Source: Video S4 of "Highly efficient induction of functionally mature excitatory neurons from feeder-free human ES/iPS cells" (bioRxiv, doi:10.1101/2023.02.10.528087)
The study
The authors turn human ES/iPS cells, grown without feeder cells, into neural progenitors over 15 days. They then dissociate and replate them in a neuronal medium to become cortical excitatory neurons, and examine their markers, electrical activity and responses to toxic agents.

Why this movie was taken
It is one of four calcium recordings at different culture ages (Videos S1–S4). The file name gives day 15+94, that is, 94 days after replating on day 15. The cells are loaded with the calcium dye Fluo-8 (shown in grey, brighter when calcium rises). The line is probably the healthy-control iPS line 201B7, but this is not stated for the movie. No drug is mentioned for this recording. Single panel, widefield fluorescence; by the methods, one frame every 750 ms for 2 min (161 frames). No clock or scale bar is visible; the scale is not given.

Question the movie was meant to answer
Does calcium change in these cells during the recording, and how does the timing compare from cell to cell?

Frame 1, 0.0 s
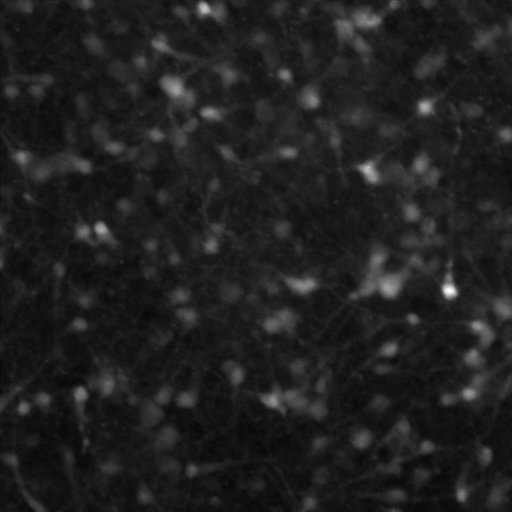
This is a dense network of human neurons, grown as cortical excitatory cells and filmed 94 days after replating. Rounded, pear-shaped and angular cell bodies lie singly or in small clumps, and some extend tapering processes, such as the brightest cell with one thick neurite. Blurred cell bodies beside sharp ones suggest that the culture is several cells deep. Shape alone cannot separate neurons from any remaining progenitors or glia.

In neurons generally, an action potential opens voltage-gated calcium channels, and glutamate can add calcium through NMDA receptors. Pumps and exchangers then clear it over seconds. Fluo-8 therefore reports firing indirectly, and at one frame every 750 ms it would blend a burst of spikes into one transient. If excitatory synapses link the cells, one cell's firing can recruit others and many should rise together; weakly connected cells should flicker independently. Glia or internal calcium stores could give slower, isolated rises. The recording tests which pattern occurs, with no drug mentioned.

At this moment, cell bodies differ widely in Fluo-8 signal and most neurites are faint. A single frame cannot say whether the brightest cells are active, since dye loading, cell thickness and focus also set brightness. For the same reason it cannot say whether the network is at rest or in the middle of an event.

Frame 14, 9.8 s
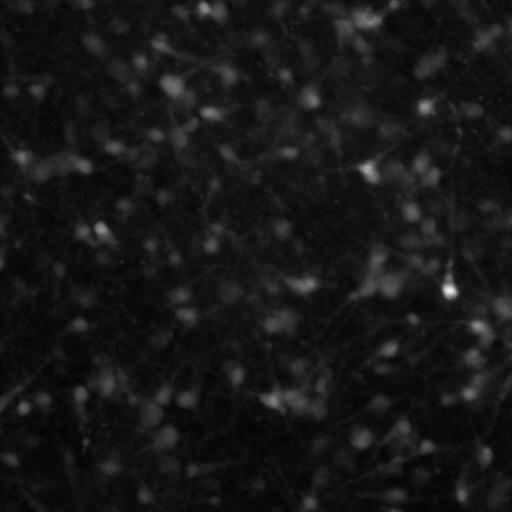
The network is probably coming down from a calcium rise that peaked just before filming. Many cells lose Fluo-8 signal together, fastest over the first few seconds and then more slowly, as expected when firing stops and pumps and exchangers clear calcium. The large cell in the clump beside the brightest neuron fades strongly, as do several scattered cells and a thick process near the culture's lower left edge. The fall flattens by about 5 s, so the network then rests for several seconds.

The brightest pear-shaped neuron and some other cells barely change, so their brightness probably reflects dye loading, cell thickness or steadily high calcium rather than this event. Bleaching may add to the overall dimming, but it would not easily explain such unequal losses between cells. A shared decline suggests coordinated activity, perhaps through excitatory synapses, but no synchronous rise has been seen yet. A new rise across the same cells would be the stronger test.

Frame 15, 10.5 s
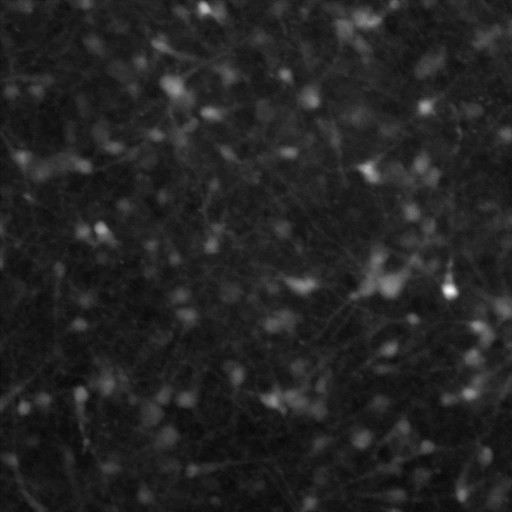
The network fires together: within one 750 ms frame interval, Fluo-8 signal rises across the whole field, most evidently in the mesh of fine neurites between cell bodies. This is the synchronous rise that was missing, and it supports a coordinated network event. The large cell in the clump beside the brightest neuron, which faded earlier, brightens strongly along with its processes, and a thick process at the lower left edge lights up. A lamp flicker would scale everything, yet the mesh rises by more than half of its resting level, typical cell bodies by about a quarter and the brightest pear-shaped neuron by only about 5%.

Probably a burst of action potentials spread through excitatory synapses, opening calcium channels in axons and dendrites. Thin processes have much membrane for their volume, so their calcium can climb quickly. Roughly four in ten cell bodies brighten beyond the glow around them and so probably join in; the rest rise no more than their surroundings. Blurred light from active neurites in other layers probably adds to this diffuse rise. Any starting cell or direction of spread is faster than this frame rate can resolve.

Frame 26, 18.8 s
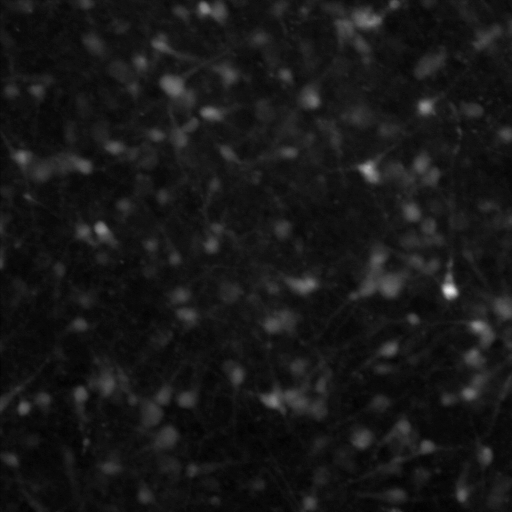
The network's burst ends, and its neurons spend the next eight seconds clearing calcium. Fluo-8 signal falls together across the field, steeply in the first 1.5 to 3 s and then more slowly, with no second rise. The fine neurite mesh loses most of its glow first, while the large cell in the clump beside the brightest neuron dims more gradually. Thin processes have much membrane per volume, so pumps and exchangers can empty them quickly; a thick cell body has more calcium to remove, and the dye itself slows the fall by binding it.

This repeats the fast-then-slow decline seen at the start, which strengthens the reading that filming began on the tail of an earlier burst. The brightest pear-shaped neuron again stays nearly constant, so not every bright cell visibly takes part. Firing probably stopped through vesicle depletion and calcium-activated potassium currents, which would also delay the next burst, but calcium imaging cannot identify the cause.

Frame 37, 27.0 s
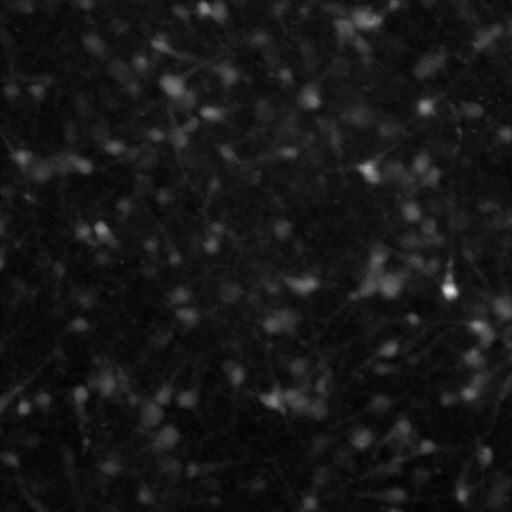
The network fires again and then recovers, all within this interval. Between 18.8 and 20.2 s, Fluo-8 signal rises across the field, again most clearly in the fine neurite mesh and in the large cell of the clump beside the brightest neuron, along with its processes. The signal has mostly fallen by about 24 s, and by 27.0 s the cells are back near their level before the burst.

This burst comes roughly 9 to 10 s after the one at 10.5 s, and the decline at the start fits an earlier burst at a similar spacing, suggesting a rhythm, though two observed rises cannot prove one. The same structures responding twice points to a stable set of connected neurons. Probably recurrent excitation ignites each burst once synapses and membrane excitability have recovered, so recovery time would help set the spacing. The return to nearly the same baseline makes bleaching a minor contributor here. The brightest pear-shaped neuron again changes little.

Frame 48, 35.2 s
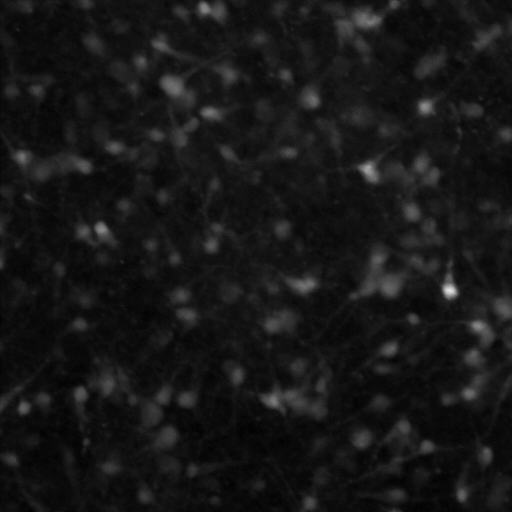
The network fires a third burst, which turns the suspected rhythm into a repeating pattern. Between 27.0 and 28.5 s, Fluo-8 signal rises together in the fine neurite mesh and in the large cell of the clump beside the brightest neuron, including its branching processes. The neurites have largely dimmed by about 31.5 s, while the large cell fades more slowly; by 35.2 s the network is again close to its level before the burst.

The three rises bracket an average interval of about 8 to 9 s, slightly shorter than my earlier 9 to 10 s estimate. Such regular spacing suits a network that recovers to a threshold and then reignites through recurrent excitation, perhaps helped by a few intrinsically active neurons. Without a synaptic blocker, these frames cannot separate the two. Synchrony is clearest in the neurites; many cell bodies, including the brightest pear-shaped neuron, still change little, so the fraction of cells taking part remains uncertain.

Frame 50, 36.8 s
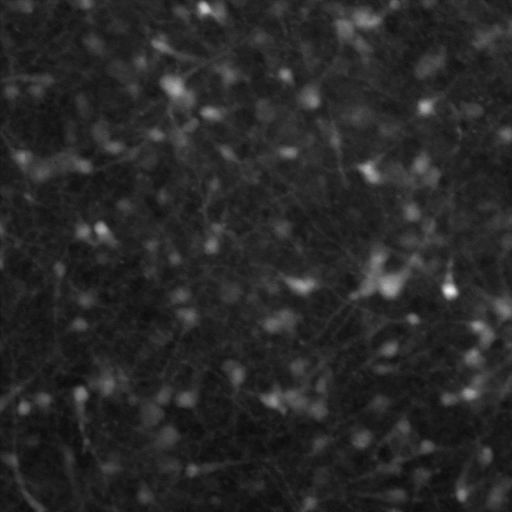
The network ignites a fourth burst, and this time sampling catches the rise partway. Fluo-8 signal lifts across the neurite mesh and the large cell of the clump beside the brightest neuron at 36.0 s, then climbs much further by 36.8 s, when the mesh rise is already about 40% larger than the peaks of the three earlier bursts. A thick process near the lower left edge and several fine neurites brighten on the same schedule. Either recurrent excitation takes about a second to recruit the network, or firing began late in the first interval and calcium kept accumulating as spikes continued; 750 ms sampling cannot separate these. The rise is equally advanced across the field, so no starting cell or travelling front is visible.

This rise comes 8.25 s after the last, so the rhythm holds. Some cell bodies, including a small one in the upper middle, also brighten strongly, so the event is not confined to neurites. Others rise no more than the neurite glow around them; whether those cells are inactive or non-neuronal is unclear. The brightest pear-shaped neuron gains under 10% while the mesh roughly doubles, which argues against a simple lamp change.

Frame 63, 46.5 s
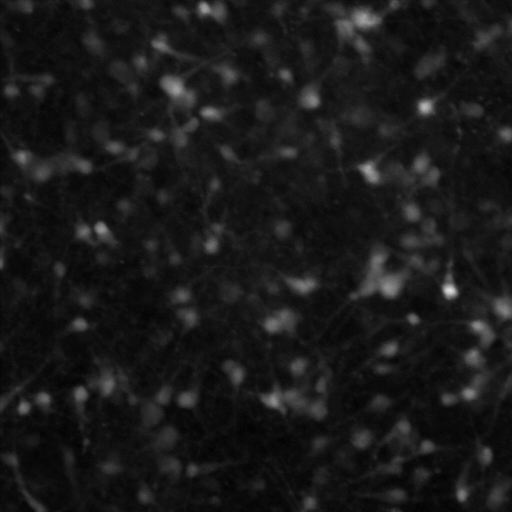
The network sustains this burst longer than the previous ones, then shuts down and stays quiet past its expected next firing time. Fluo-8 signal climbs for about three seconds to a peak near 39.0 to 39.8 s, twice the rise of any earlier burst, then falls steeply by 42.0 s and more slowly afterwards. Continued spiking probably kept calcium entering for a few seconds before synaptic depletion or potassium currents ended it.

This burst also reaches many more cell bodies. Nearly six in ten now brighten beyond the neurite glow around them, and some that barely responded before join clearly. Most peak about one frame after the mesh: a rounded one below the large cell's clump rises to more than double its resting level and peaks last, near 40.5 s. At 46.5 s the neurite mesh is almost back to rest, while this cell and several others remain well above their level before the burst. Sustained firing probably loads bulky somata that short bursts hardly move.

More than 10 s have passed since this burst began without another, so the 8 to 9 s spacing is not strict. A longer burst may need a longer recovery, but one example cannot establish that.

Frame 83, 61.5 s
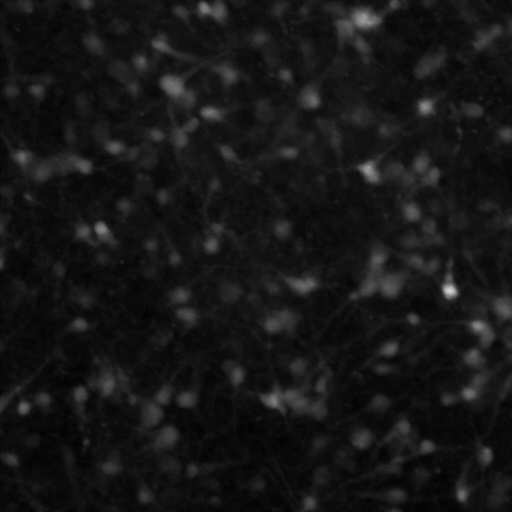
The network stays quiet through 54.0 s while its cell bodies finish clearing calcium, then fires a fifth, clearly weaker burst. Fluo-8 signal falls steadily in the large cell's clump and in the rounded cell body below it, and a curved process at the lower left corner goes nearly dark. From 54.8 s the neurite mesh and the large cell brighten together to a peak near 55.5 s, then fade again by 61.5 s. The mesh rise is only about 40% of that in the first three bursts and takes two frames to build.

This burst starts 18.75 s after the previous one, roughly double the usual spacing, and no small failed burst shows in between. Both the delay and the weak response support the idea that a longer burst needs a longer recovery, probably because synapses must refill with vesicles and calcium-activated potassium currents must decay. The network has recovered enough to ignite but probably not enough to fire fully. Many cell bodies are dimmer at 61.5 than at 46.5 s, so their high signal then was largely lingering calcium from the long burst.

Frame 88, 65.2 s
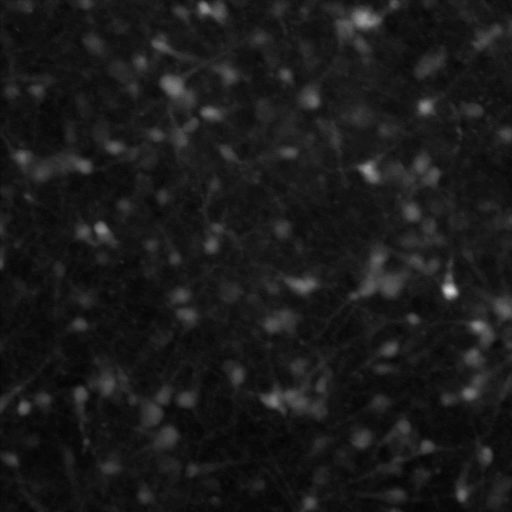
The network stays quiet for about three seconds, then begins what is probably a sixth burst. Fluo-8 signal barely changes or drifts slightly down through 64.5 s. At 65.2 s it lifts modestly in the neurite mesh across the whole field, including fine processes in the middle of the culture and one descending from a cell body near the lower left. The large cell's clump brightens in the same frame, as do that lower-left cell body and a small round one in the upper middle, so some somata join from the start. Many other cell bodies rise no more than the neurite glow around them. One frame cannot rule out a small event that fails to grow. The brightest pear-shaped neuron gains only about 3% while the mesh gains about a quarter, which a simple lamp change would not explain.

This onset comes 10.5 s after the fifth burst, close to the usual spacing. If it grows, a return to short spacing after a weaker burst would fit the idea that smaller bursts need less recovery, probably because they deplete synapses less.

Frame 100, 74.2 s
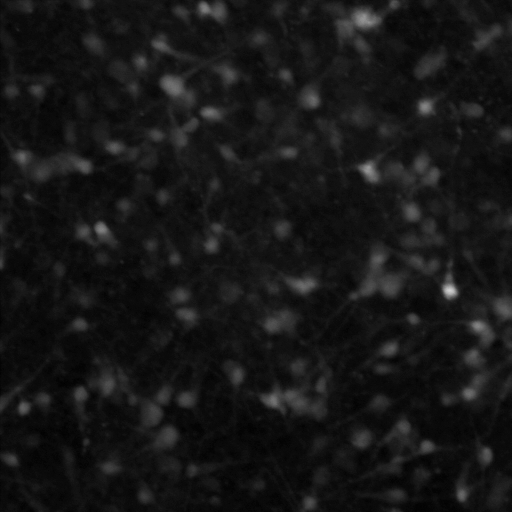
The network completes the sixth burst, a small one, then returns to quiet. Fluo-8 signal peaks at 66.0 s, most clearly in the large cell's clump and its descending processes, so the faint lift at 65.2 s was the start of a real event. The neurite mesh then dims over the next few seconds, and the large cell fades more gradually. By 74.2 s, fine processes in the middle of the culture and the one below the lower-left cell body are fainter than at 65.2 s.

The mesh rise is about half that of the first three bursts, but somewhat larger than in the fifth. This suggests fewer spikes per neuron or fewer neurons recruited, probably because synapses had only partly recovered from the long burst. No seventh burst is evident 9 s after this onset. If the silence continues, it would weaken my idea that smaller bursts need less recovery; chance in when recurrent excitation ignites could also vary the spacing. The brightest pear-shaped neuron again shows no clear burst of its own.

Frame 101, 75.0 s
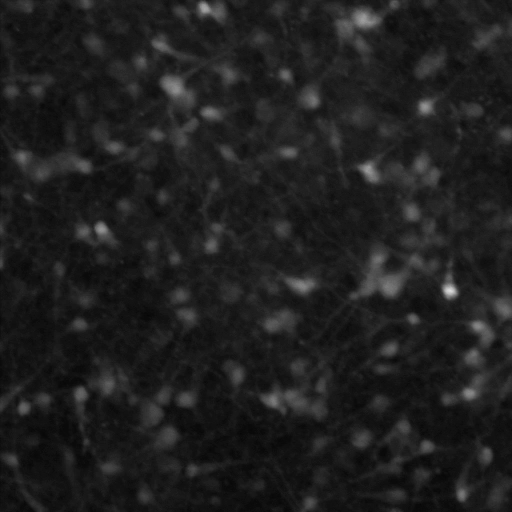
The network fires a seventh burst, and recruitment is fast: within one 750 ms interval, Fluo-8 signal rises through the neurite mesh across the field. The large cell in the clump beside the brightest neuron brightens with its branches. So do the curved process at the lower left corner, the process descending from the lower-left cell body and a slender one in the upper middle. Most cell bodies change proportionally less, and the brightest pear-shaped neuron hardly at all, which again argues against a lamp change.

This onset comes 9.75 s after the sixth, so my last note was too quick to doubt the rhythm. Short spacing after a small burst now fits the recovery idea, though chance ignition remains possible. In this single frame the mesh already rises beyond the full peaks of the fifth and sixth bursts. Bursts have therefore grown step by step since the long one, as expected if synapses are refilling over tens of seconds and recurrent excitation spreads more readily each time.

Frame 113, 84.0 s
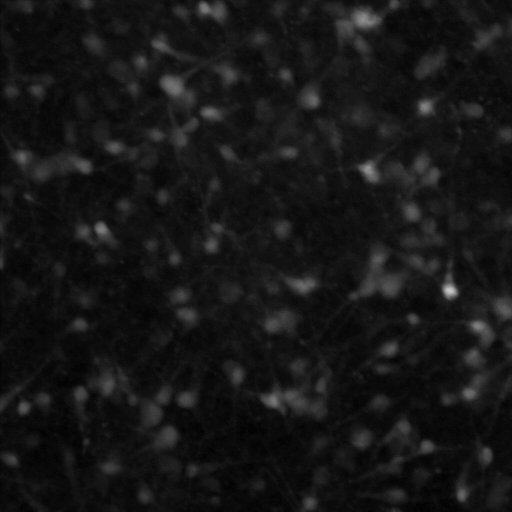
The network ends its seventh burst quickly and spends the rest of the interval recovering. The neurite mesh has already lost about half of its Fluo-8 rise by 76.5 s, then dims more slowly through 84.0 s. The curved process at the lower left corner, the one descending from the lower-left cell body and the slender one in the upper middle all fade, while the large cell's clump declines more gradually. The 75.0 s frame therefore probably caught the burst near its peak, although a brief maximum just afterwards could have been missed.

Unlike the long fourth burst, this one leaves no lasting rise in the cell bodies; those that joined fall back within a few seconds, only a little later than the neurites. Probably each neuron fired only a short run of spikes, enough to raise calcium in thin processes but adding less to bulky somata. No eighth burst is visible 9 s after onset, which is still within the usual spacing, so the recovery idea is neither strengthened nor weakened yet.

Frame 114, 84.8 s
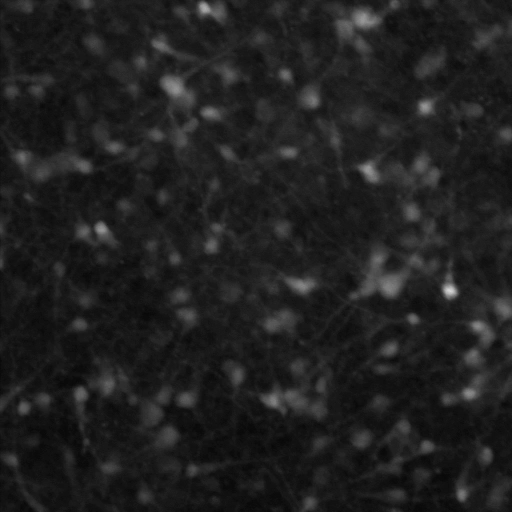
The network fires an eighth burst, again recruiting widely within one 750 ms interval. Fluo-8 signal rises through the fine neurite mesh across the field and in the large cell of the clump beside the brightest neuron, including its branches. The curved process at the lower left corner, the one descending from the lower-left cell body and the slender one in the upper middle light up again, so the same pathways are being re-used. Many cell bodies rise no more than the neurite glow around them; whether they are inhibited, inactive or non-neuronal cannot be told.

The last two gaps are each 9.75 s, so the rhythm has settled again after the long pause. The rise is again larger than the one before, the third increase in a row. My idea that smaller bursts need less recovery now looks too simple, since bursts of growing size keep nearly the same spacing. More probably, the network can reignite after about 8 to 10 s, while burst strength recovers from the long fourth burst over a slower course, perhaps as reserve vesicles refill.

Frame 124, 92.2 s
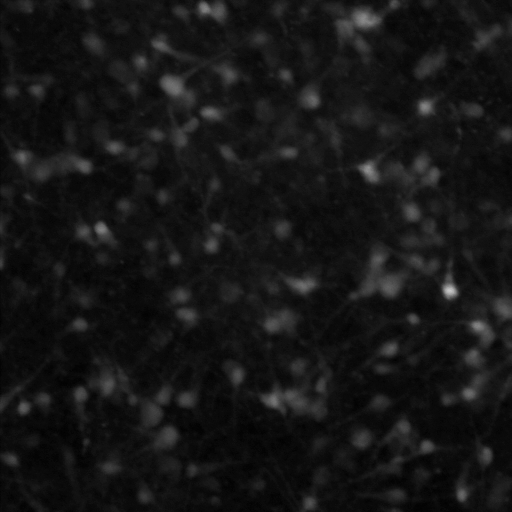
The network's eighth burst is over almost as soon as it appeared, and its neurons spend the interval clearing calcium. The neurite mesh loses about half of its Fluo-8 rise by 86.2 s, dims further by about 88.5 s, then changes little through 92.2 s. The large cell in the clump beside the brightest neuron declines more gradually.

Some cell bodies clearly join this decay: the small round one in the upper middle and the lower-left one with the descending process both fade, along with that process. The eighth burst therefore included at least some somata, although many others lose no more signal than the neurite glow around them. Probably these more strongly active neurons took in enough calcium to show a somatic transient, while weakly driven or bulkier cells did not.

Several slender processes toward the lower right stay visible after the mesh darkens, so their signal probably reflects resting dye more than burst firing. No ninth burst has begun 7.5 s after onset, still within the usual recovery time.

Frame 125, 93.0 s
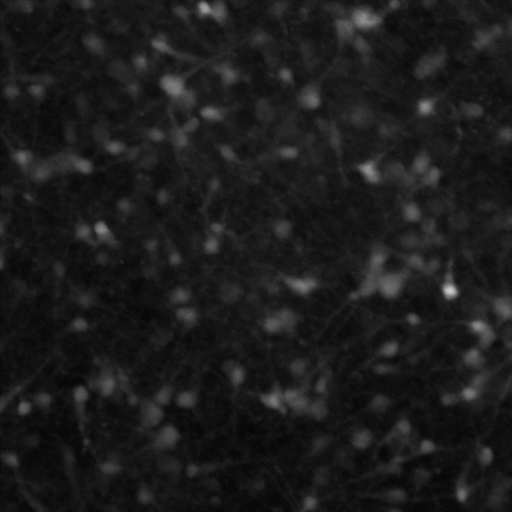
The network starts a ninth burst: within one 750 ms interval, Fluo-8 signal rises through the neurite mesh across the field. The large cell's clump brightens modestly, along with the branch running from it toward the culture's centre. The curved process at the lower left corner, the process descending from the lower-left cell body and the slender one in the upper middle also light up again. Most cell bodies hardly change, including the brightest pear-shaped neuron, as expected if this frame catches calcium entering thin processes before it can build up in bulky somata.

This onset comes about 8 s after the eighth, a little sooner than the previous spacings of 9 to 10 s. The rhythm is therefore steady but not clock-like, although sampling accounts for some of the variation. Probably recovery sets a minimum wait, after which chance spontaneous spikes or synaptic release decide when recurrent excitation catches. The repeated use of the same processes supports stable wiring, but does not identify a starting cell.

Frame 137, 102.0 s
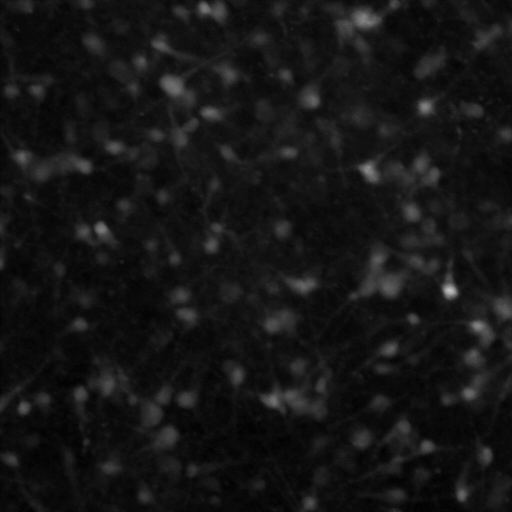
The network's ninth burst grows for one more frame and then dies away, with no tenth burst evident by 102.0 s, 9 s after onset. Fluo-8 signal peaks at 93.8 s, when the large cell's body brightens strongly and most other cell bodies about double their first small rise. This supports my last suggestion that the previous frame caught calcium still building. The neurite mesh then falls mainly over 3 to 4 s and changes little afterwards. The curved process at the lower left corner and the slender one in the upper middle fade, while the large cell's clump dims more gradually. The small round cell body in the upper middle and the lower-left one with its descending process also lose signal, as after the eighth burst, so the same somata probably take part repeatedly.

Many other cell bodies never rise beyond the neurite glow around them. Each burst was probably too brief to load them strongly, or those cells fire little. The present silence still fits the usual 8 to 10 s spacing, with synapses and excitability probably near recovery.

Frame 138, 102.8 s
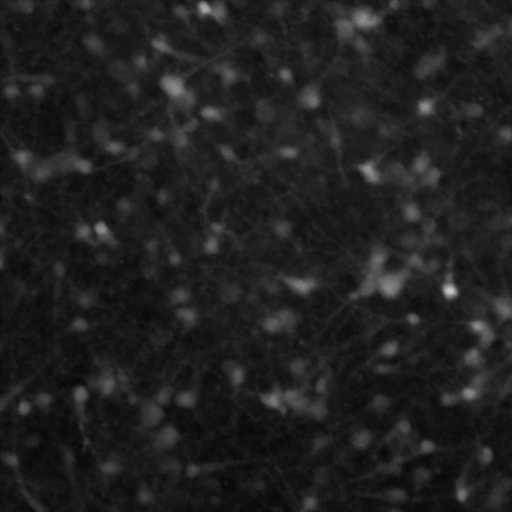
The network fires a tenth burst, recruiting widely within one 750 ms interval. Fluo-8 signal rises across the neurite mesh, and the curved process at the lower left corner, the one descending from the lower-left cell body and the slender one in the upper middle all light up again. The large cell beside the brightest neuron brightens clearly in its body as well as its branches, about as much as at the ninth burst's peak and more than in that burst's first frame, so this frame was probably caught later in the rise.

This onset comes 9.75 s after the ninth, so the shorter 8 s gap was variation rather than a lasting speed-up, consistent with a recovery time plus chance ignition. The mesh rise is now close to that of the first three bursts, so the network has largely regained its strength since the long burst. Small rounded patches within the mesh brighten least. These are probably spaces with few active neurites, perhaps occupied by poorly loaded cells. Many cell bodies gain no more than their surroundings, so visible participation remains uneven.

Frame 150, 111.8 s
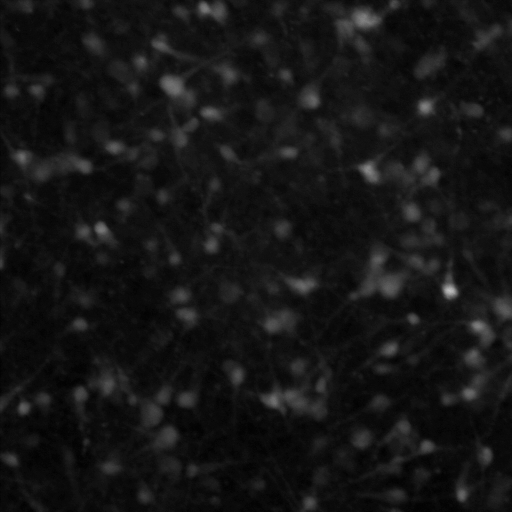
The network's tenth burst holds near its peak for one more frame, then stops, and its neurons clear calcium with no eleventh burst by 111.8 s, 9 s after onset. Fluo-8 signal in the neurite mesh drops most between 103.5 and 106 s, then levels off by about 107 s. The curved process at the lower left corner and the slender one in the upper middle become faint. The large cell in the clump beside the brightest neuron dims more slowly, still losing signal after the mesh has settled, so its stronger onset did not lead to prolonged firing like that of the fourth burst.

The small round cell body in the upper middle and the lower-left one with its descending process fade again. That makes three consecutive bursts in which these somata decline with the network, so they are probably regular participants. Many others change no more than the neurite glow around them, including the brightest pear-shaped neuron. The quiet spell remains within the usual recovery time, so the network is probably close to ready for another ignition.

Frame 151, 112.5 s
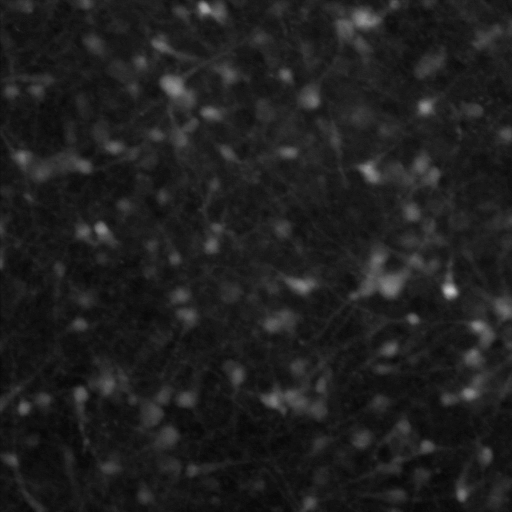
The network fires an eleventh burst, recruiting widely within one 750 ms interval. Fluo-8 signal rises through the neurite mesh, and the familiar curved process at the lower left corner, the one descending from the lower-left cell body and the slender one in the upper middle all reappear. The large cell beside the brightest neuron brightens in its body and in thin branches fanning toward the culture's centre, probably dendrites or axons flooded with calcium by the same spike volley.

This onset comes 9.75 s after the tenth. The last six onsets average roughly 9.5 s apart, so since the long pause the network has kept a fairly regular cycle, consistent with slow recovery followed by rapid recurrent ignition.

The burst is about as strong as the last few, so the step-by-step growth that followed the long burst has levelled off. No cell body falls as the mesh rises, so there is no sign of cells silenced during the burst, although neurite glow overlying a cell could hide a small drop.

